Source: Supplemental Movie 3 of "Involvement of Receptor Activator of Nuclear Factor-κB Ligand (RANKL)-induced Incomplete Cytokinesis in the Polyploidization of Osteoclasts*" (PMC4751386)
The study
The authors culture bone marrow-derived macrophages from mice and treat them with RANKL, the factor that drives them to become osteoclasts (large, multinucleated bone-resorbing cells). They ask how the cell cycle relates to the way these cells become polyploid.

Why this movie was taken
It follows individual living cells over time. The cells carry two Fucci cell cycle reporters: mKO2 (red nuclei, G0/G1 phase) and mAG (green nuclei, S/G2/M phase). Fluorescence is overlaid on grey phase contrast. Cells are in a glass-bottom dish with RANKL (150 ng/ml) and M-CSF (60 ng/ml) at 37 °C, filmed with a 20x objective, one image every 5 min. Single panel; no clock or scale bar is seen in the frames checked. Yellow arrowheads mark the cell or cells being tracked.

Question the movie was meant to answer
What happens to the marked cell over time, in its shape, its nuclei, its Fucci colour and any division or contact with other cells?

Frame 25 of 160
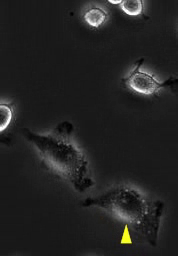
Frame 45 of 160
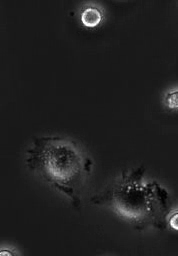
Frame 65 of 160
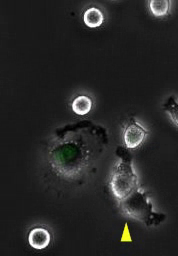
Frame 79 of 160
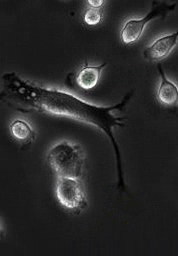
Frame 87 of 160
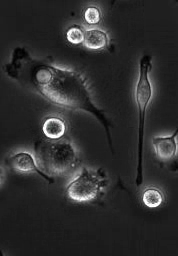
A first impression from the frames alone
Two already re-spreading lobes become one cell within a step, although another sister pair touches for a long time without merging. At 64-65 the two lobes have a visible boundary and ruffles at opposite ends, so mitotic exit is well under way. Afterward there is one broad cell. The neighbour's daughters touch repeatedly from 78 into the 110s and never merge, so contact between sisters is not enough. This internal comparison favours late furrow regression through a still-open bridge over membrane fusion between finished daughters. The mechanism is inferred, and only one pair of each kind is seen.

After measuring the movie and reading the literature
Nearly divided cell closes back into one
A precursor of bone-resorbing cells splits into two lobes that have begun to spread, then within one image step is a single cell, later seen with two nuclei; the paper already shows this very event and calls it incomplete cytokinesis.

The tests that would separate furrow regression from sister fusion, a midbody or membrane label and cytoplasmic exchange, are absent from these data. The mechanism is therefore untested.

What is seen: the marked macrophage furrows, becomes two lobes with a boundary at frames 63-65, extends ruffles at opposite ends, and is one broad cell at frame 66. Boundary contrast rises from 8.5 to 18.2, then falls to 5.8, inside the 1.5-6.6 range of undivided cytoplasm. The measure is imperfect: it gives 4.8 at frame 62, where a furrow is plainly visible. The single cell persists and later holds two green nuclear patches.

The printed clock in Fig 4B shows that the movie runs at about 7.5 min per frame on average, so the lobes lasted about 25 min and merged within one 5-min step.

The neighbour's daughters, side by side on and off, keep a strong boundary in 6 of 6 frames tested. The marked cell's own second division gives another pair that stayed adjacent for about 70 min and separated. With the Movie 4 pair, 3 of 3 comparison pairs stayed two cells, but two of these were chosen by the authors because they completed. In the paper's counts about 29% of cells show incomplete cytokinesis and 33% cytokinesis at this RANKL dose, so seeing one of each is ordinary. The comparison weakly supports the reader's inference; it does not establish it.

The same return to one cell occurs in 3 more events, two in Movie 1 and one in Movie 2, all selected by the authors. In 2 of these 4 the lobes are still round, so re-spreading is not a required stage. All 4 merge soon after the furrow, which favours an uncut bridge. Timing relative to fusion is mixed: the 24.3 h event precedes every plotted fusion, this event at 35.1 h is only just before onset, and those at 40.25 and 44.0 h fall inside the fusion period. In my first draft I used timing as support for all events; that was too broad. I put late cytokinesis failure through an uncut bridge at about 75%.

The event itself is published. The supplement assigns this movie to Fig 4B, which boxes this exact step, and Fig 11 counts it with RANKL dose and inhibitors. The nearest idea elsewhere is re-fusion of tethered sisters in Hodgkin cells. What is left is a comparison of few, mostly selected pairs, so novelty and interest are low.

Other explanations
1. Membrane fusion of separated sisters, about 18%. For: visible boundary, independent ruffling, and fusion-period timing in 2 of 4 events. Against: speed after the furrow, and the 24.3 h event. The non-merging pairs (neighbour; marked cell's second division; Movie 4 pair: 3 of 3 stay two) count only weakly against it: they may differ in ploidy, fusion competence or contact, and two of them were selected because they completed.
2. One lobe sliding over the other, about 4%. Against: the cell stays single until its next division at 150 and has two nuclei.
3. Splice or dropped-frame artefact, about 3%. Images do appear dropped, but Fig 4B shows the same jump in its 5-min panels.

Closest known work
PMC4751386 (source, opened): the same cell, same step, named and counted. Left over: only the neighbour comparison and the regression-versus-fusion argument.
PMC5432067 (opened at passages): states that giant Hodgkin-Reed-Sternberg cells arise by incomplete cytokinesis and re-fusion of tethered sisters, citing PMC3870723 (could not be opened). Same idea, different cell type.
PMC7461040 (opened at passages): review citing the source for this route; no mechanism in those passages.
PMC2669054 and PMC6721694: seen in search only.

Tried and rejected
Splice as the cause of the sudden merge (Fig 4B shows the same jump). Cell overlap (persistence, two nuclei). Spreading before merging as a defining stage (2 of 4 events merge while still round). Fusion timing as a general argument (holds clearly for 1 of 4 events, borderline for this one, fails for 2). Continuous contact of the neighbour's daughters (only on and off). Boundary measure as a stand-alone proof (misses the furrow at 62). Movie 5 (interval too long).

